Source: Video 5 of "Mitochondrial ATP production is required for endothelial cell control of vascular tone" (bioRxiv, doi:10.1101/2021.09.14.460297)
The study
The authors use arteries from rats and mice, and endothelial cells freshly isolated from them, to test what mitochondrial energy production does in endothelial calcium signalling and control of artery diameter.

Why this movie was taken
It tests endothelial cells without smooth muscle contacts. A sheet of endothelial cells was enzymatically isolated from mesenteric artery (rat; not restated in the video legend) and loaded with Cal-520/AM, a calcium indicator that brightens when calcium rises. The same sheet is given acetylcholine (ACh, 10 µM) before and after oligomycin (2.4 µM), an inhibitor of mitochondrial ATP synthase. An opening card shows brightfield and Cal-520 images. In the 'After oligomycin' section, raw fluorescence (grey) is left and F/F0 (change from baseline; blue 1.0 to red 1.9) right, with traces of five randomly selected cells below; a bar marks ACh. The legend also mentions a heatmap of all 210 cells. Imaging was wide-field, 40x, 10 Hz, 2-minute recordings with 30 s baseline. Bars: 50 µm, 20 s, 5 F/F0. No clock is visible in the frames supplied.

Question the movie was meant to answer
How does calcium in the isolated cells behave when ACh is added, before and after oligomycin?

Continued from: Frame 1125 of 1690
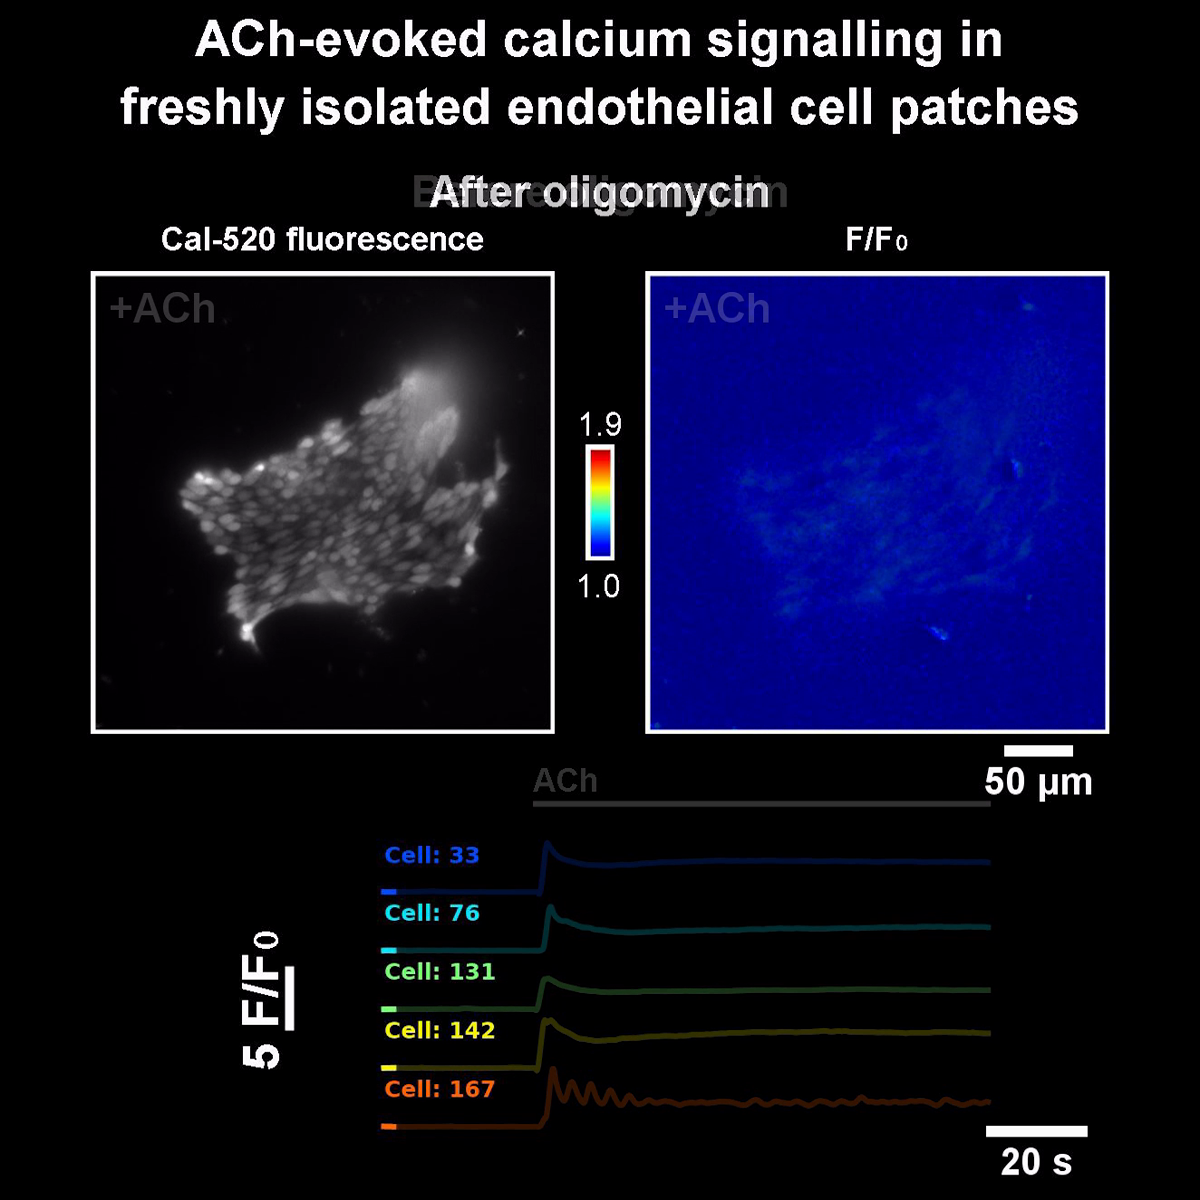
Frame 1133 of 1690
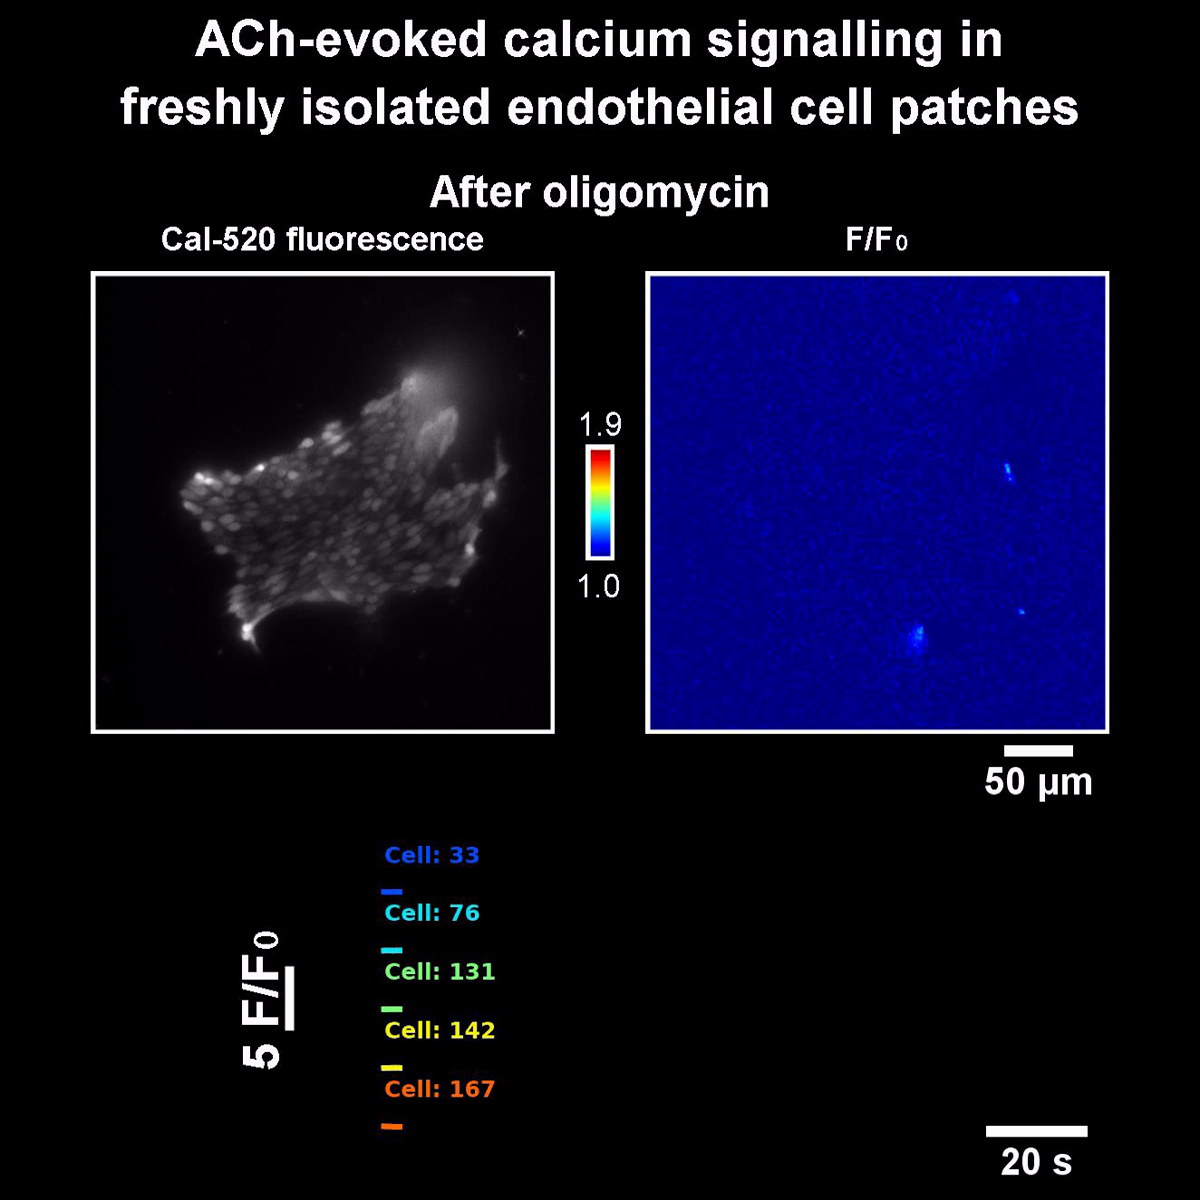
The endothelium stays at rest under oligomycin, now seen without the earlier recording over it. About 4 s in, all five traced cells are still flat and the whole sheet sits near 1.0 in F/F0, which here is a fair test because this map's reference is within a few per cent of rest. The only spots above baseline lie in the notch beside the clump and off the free edge, where fragments showed before, so they are probably debris or cell remnants.

With the overlay gone, raw Cal-520 is about a fifth dimmer than at rest before the first ACh, if the display scale is unchanged. That argues against calcium overload under oligomycin, but dye loss, bleaching or a modestly lower resting calcium would look alike.

In the endothelium of intact rat arteries, oligomycin alone left the mitochondrial membrane potential unchanged (PMC6341391), so mitochondria could still take up calcium. If that holds here, a weaker ACh response would point more to lost ATP production than to lost calcium uptake. ACh has not yet been added.

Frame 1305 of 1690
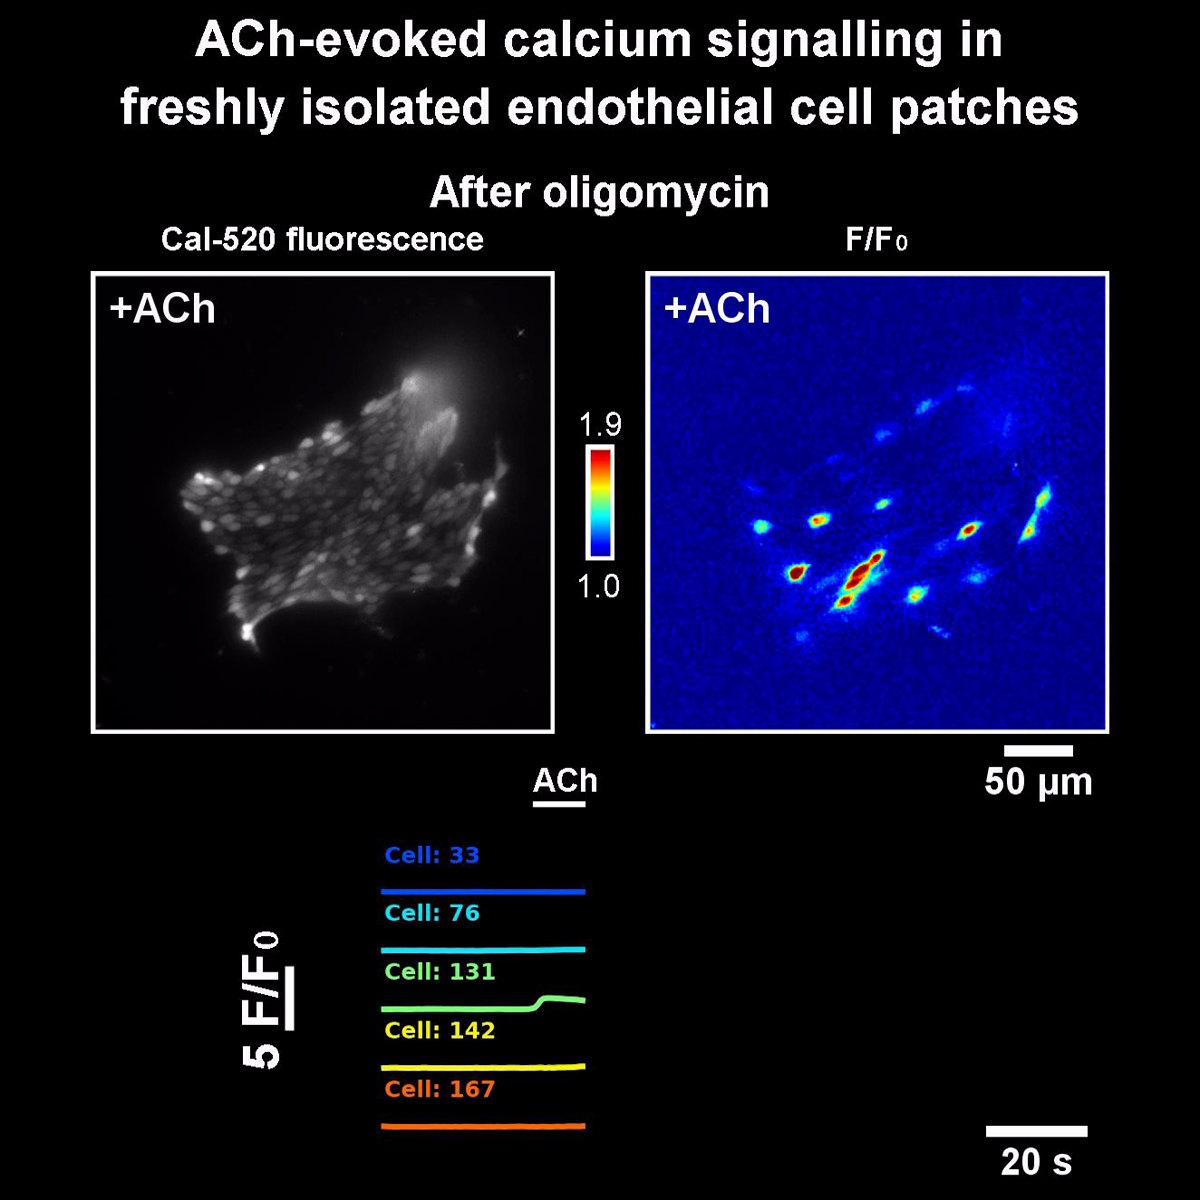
Under oligomycin, the endothelium has lost its spontaneous firing, and ACh now recruits only a minority of it, slowly. Not one cell shows a brief event in the roughly 30 s baseline, where about 18 did before the inhibitor. Cell 131, at the margin, responds first, around the start of the ACh bar, followed by two interior cells; these three stand out at about 4 s. By 10 s roughly ten cells have risen by half or more and about two dozen, of some 200, by a fifth. Before the inhibitor, nearly every cell had joined within 3 s.

The strongest responders reach about two to two and a half times rest, so receptors and releasable stores are not lost everywhere. More likely, fewer cells cross their release threshold, perhaps because low ATP limits IP3-receptor opening or PIP2 resupply for IP3 production. Poor store filling is less likely: oligomycin did not reduce store content in intact artery endothelium (PMC6341391).

Cell 131's step is smaller than before and already easing; 33, 76, 142 and 167 stay nearly flat. Cells between two early interior responders activate later, possibly through gap junctions. This is also a second ACh exposure, so desensitisation or incomplete recovery could contribute.

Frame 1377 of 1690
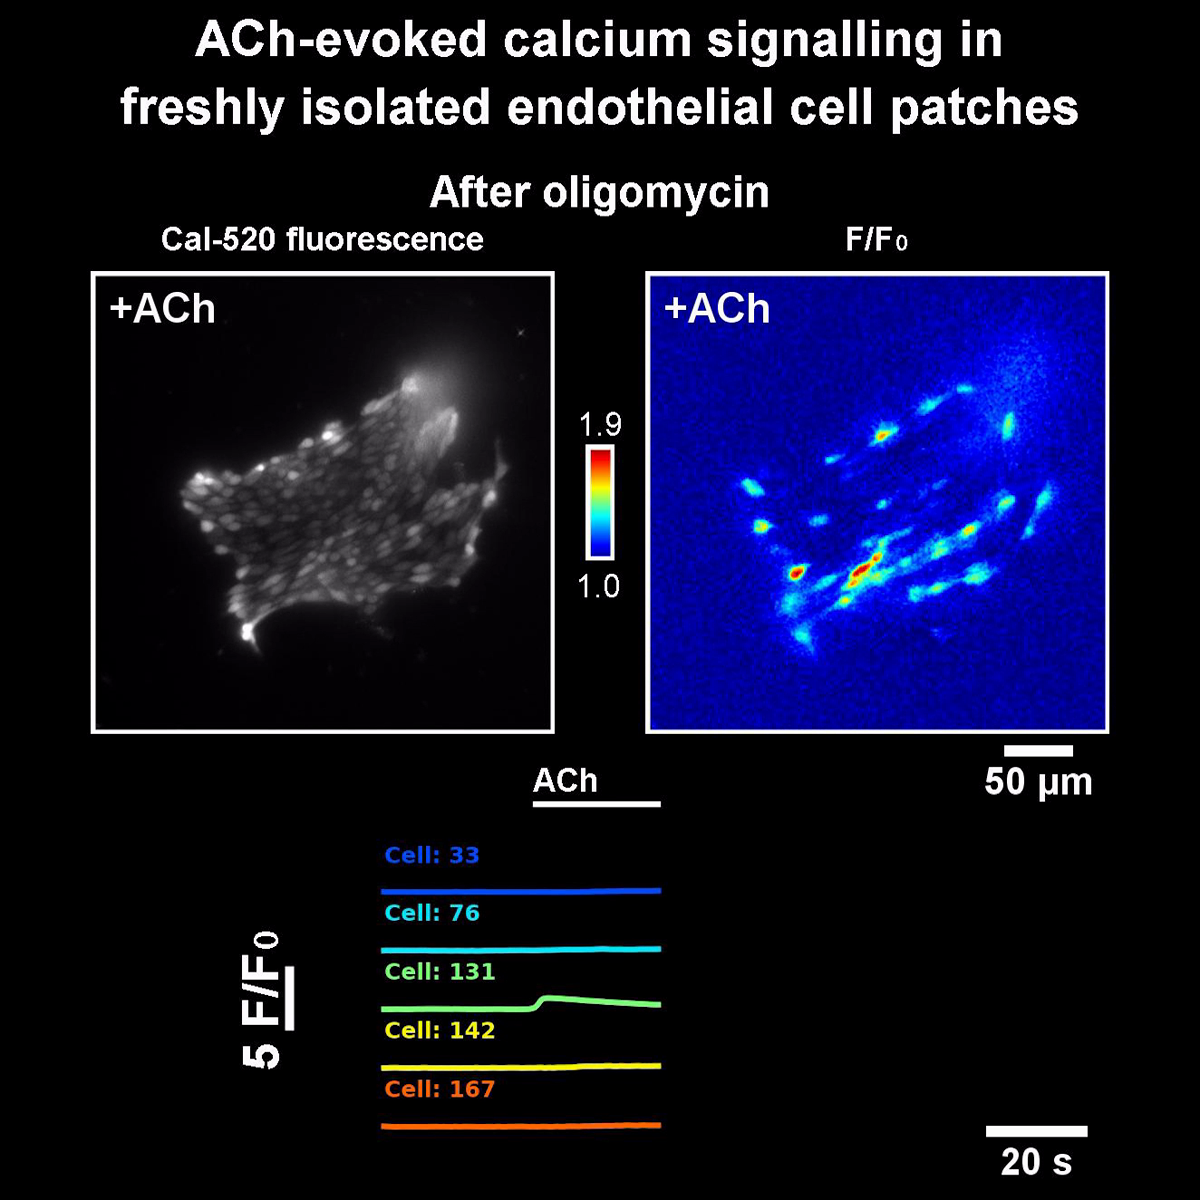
Under oligomycin, the ACh response broadens but stays weak and patchy. Over about 15 s, to roughly 25 s after ACh, more cells rise gradually, mostly to low or middling F/F0, along margins and in strands between early responders. Much of the upper interior stays dark. I noted no wider spread earlier, but cells beside the interior responders have since risen. Calcium or IP3 crossing gap junctions could explain this, as could slow, independent release or, partly, out-of-focus light.

The early responders mostly fade slowly without the repeated flares seen before oligomycin. Their stores may empty once without regenerative release cycles recovering. Cell 131 has lost over half its small step, so some calcium clearance continues, possibly using glycolytic ATP. Cell 142 edges up, 76 barely rises, and 33 and 167 stay nearly flat, whereas all five previously held a clear plateau. The sustained phase is therefore weakened too, not merely delayed, at least so far.

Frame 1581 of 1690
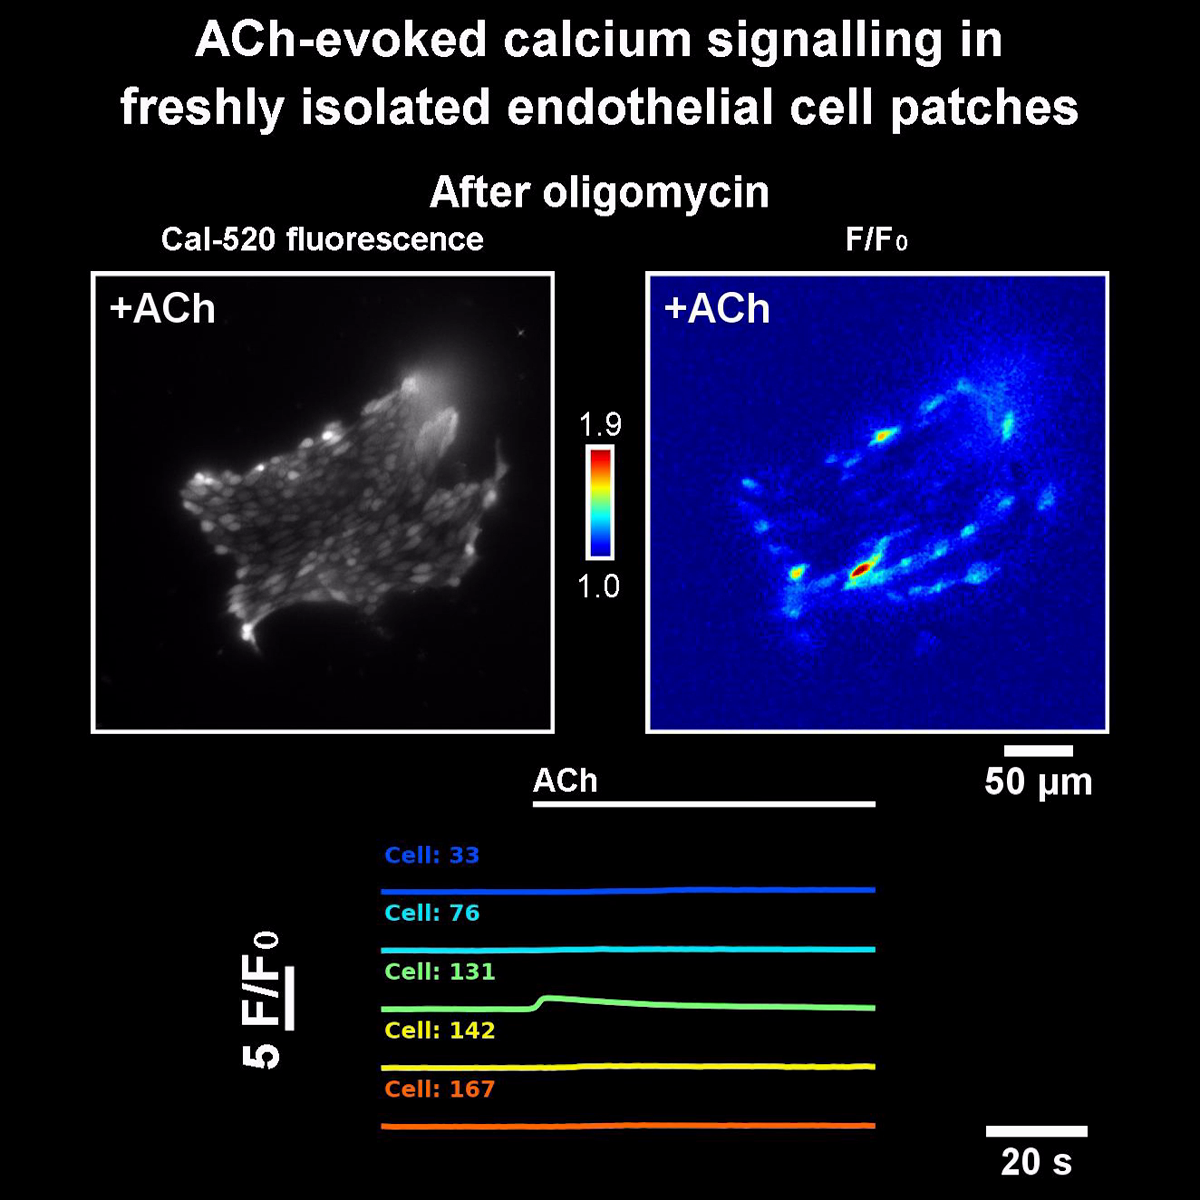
Under oligomycin, the ACh response is now running down rather than settling onto a plateau. Over about 42 s, to nearly 70 s after ACh arrived, most responding strands and margin cells dim gradually with ACh still present, and few new cells join. Before the inhibitor, all five traced cells were still well above baseline at this stage. Now 131 has returned almost to its starting level, while 76, 142 and 167 stay nearly flat and 33 barely rises.

Cell 131's smooth return shows that this cell can still clear calcium, so its pumps have probably not failed outright. Emptied stores should normally open store-operated entry, so the missing plateau suggests that most stores were never strongly released, or that entry is impaired too.

One interior responder remains at the top of the F/F0 scale, and a few margin cells stay moderately high. Residual release, continued entry or poor clearance could explain these exceptions. ACh desensitisation remains possible.

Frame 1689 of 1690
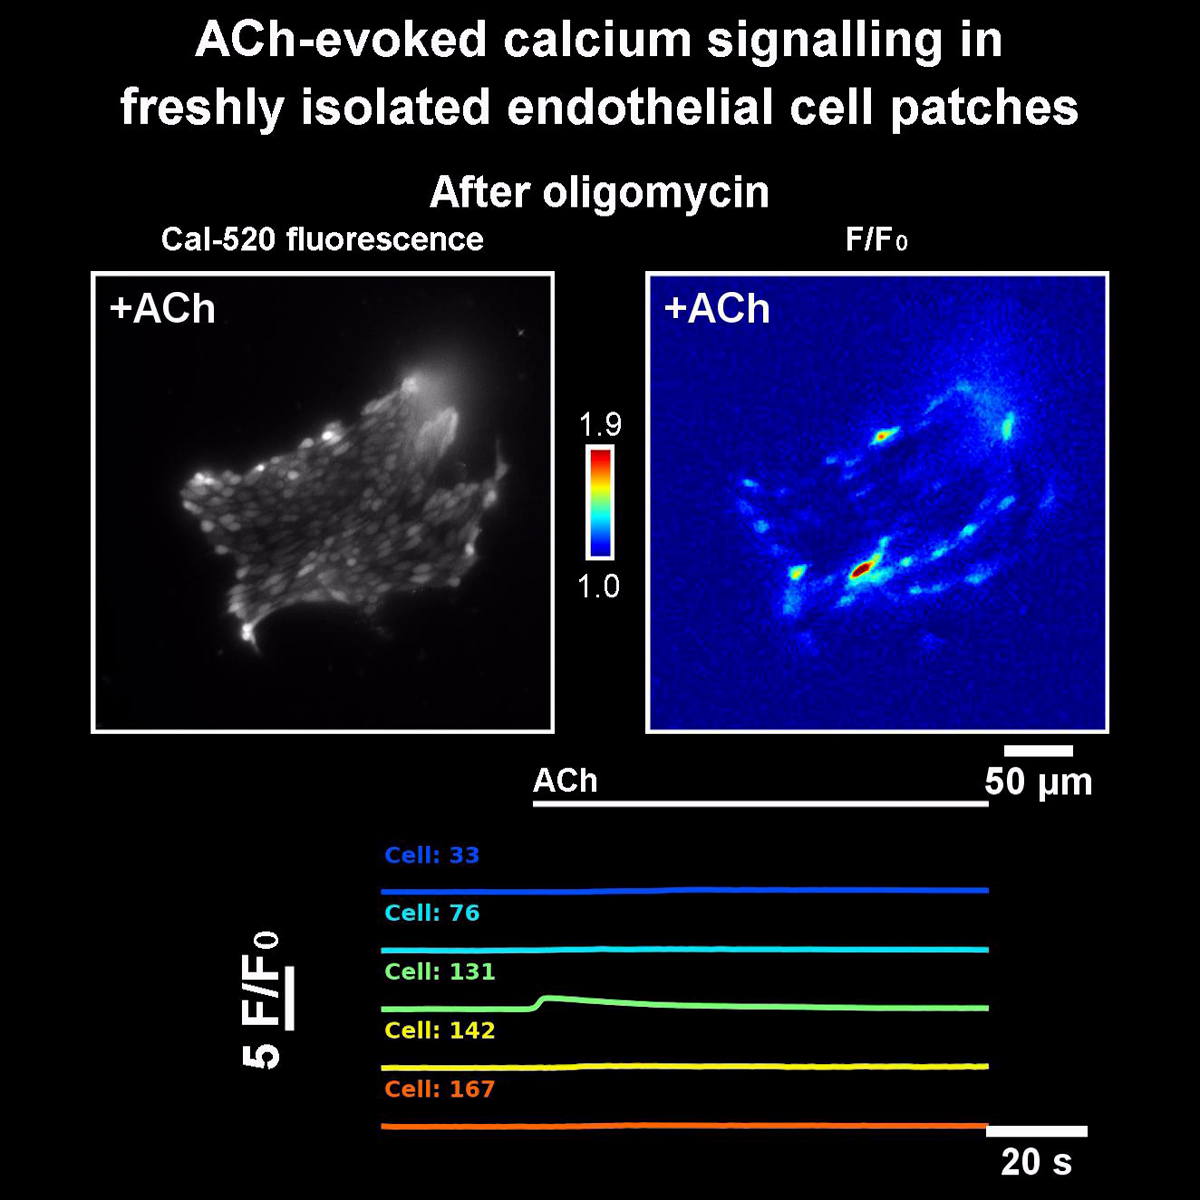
Under oligomycin, the ACh response finishes without any general recovery. Over about 22 s, to roughly 90 s after ACh arrived, several strands and margin cells fade a little more, while 131 stays just above its starting level and the other four traces remain nearly flat. One interior cell gives a low, slow flare, rising about 15% above its previous level and falling again over some 10 s. It is a cell that had fired about every 5 s before the inhibitor. One early responder near the lower margin, which had faded, also creeps up again. Release has therefore not stopped altogether, but it is rare, weak and slow; before the inhibitor, all five traced cells held a clear plateau and several cells were still cycling.

The same interior cell remains at the top of the F/F0 scale, at more than twice its resting Cal-520 and rising slightly, which suggests continued entry, renewed release or poor clearance.

The isolated sheet therefore responds strongly to ACh without smooth muscle contacts, and poorly after oligomycin. This supports an endothelial need for mitochondrial ATP, probably to start and sustain IP3-driven release. The movie does not show which step fails. Desensitisation is untested here, although repeated ACh gave reproducible responses in intact arteries (PMC6891240, PMC4836367).

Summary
ACh normally drives IP3-mediated calcium release in endothelium; entry sustains the signal, and ATP-driven pumps clear calcium and refill stores. Before oligomycin, about 18 of some 200 cells fired briefly and separately during the 30 s baseline. The first cells responded about 1.5 s after ACh, and nearly all had joined about a second later, a typical cell reaching three times its resting Cal-520. Calcium then fell to a plateau, about two and a half times rest, held until ACh had been present for about 90 s. Some cells also fired repeatedly: cell 167 began with a period near 4 s and damped, while others cycled every 5.5 s almost undiminished to the end.

Under oligomycin, no cell fired spontaneously. Three responded clearly by 4 s after ACh and roughly ten by 10 s; weak activity broadened until about 25 s, when under a third of cells were more than a fifth above rest, then mostly faded by 90 s. Cell 131 rose modestly and recovered; the other four traced cells barely changed. The likely explanation is that too little mitochondrial ATP limits release, though the failing step is unseen here.

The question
Before oligomycin, ACh evokes a fast, sheet-wide calcium rise, then a plateau with mostly asynchronous firing (frames 688-1117). After it, the response is slow, sparse, much smaller and poorly sustained (1261-1689), and spontaneous firing is lost too. The movie answers this descriptive question clearly for one sheet. It answers only partly whether lost mitochondrial ATP is the cause, because the second ACh exposure has no inhibitor-free repeat. In intact arteries, repeated ACh gave reproducible responses (PMC6891240, PMC4836367), and oligomycin alone changed neither mitochondrial potential nor store content (PMC6341391). The study's Video 6 shows smaller, slower calcium rises to uncaged IP3 under oligomycin. Together these favour a fault at or after IP3-receptor activation over desensitisation or empty stores.

The traces and raw Cal-520 are the safer evidence. The first F/F0 map is referenced to about twice the resting level, so it hides the spontaneous events and makes the plateau look nearly dark (785); the second is referenced close to rest. The same map value therefore means a response about half as bright, relative to rest, after oligomycin.

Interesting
1. Cell 131 was among the first to respond in both recordings, had the lowest peak of the traced cells before oligomycin, yet gave the only clear traced response after it. Some cells may rely more on glycolysis or have a lower release threshold. Confidence is low, from one cell; compare both responses across all 210 cells, with an ATP sensor and glycolysis inhibition.

2. Two cells about 130 µm apart fired every 5.5 s within a second of each other for over a dozen cycles, while the cells between them stayed steady. They may share a similar period and a common start at ACh, or be coupled. The timing is clear, the cause uncertain; test gap-junction block, staggered local ACh and partial SERCA inhibition.

3. Under oligomycin, one interior cell stayed at more than twice rest and rose slightly late, while 131 recovered. This could reflect poor clearance, continued entry or injury. Persistence is fairly certain, its cause is not; remove external calcium, wash out ACh and add a membrane-integrity dye.

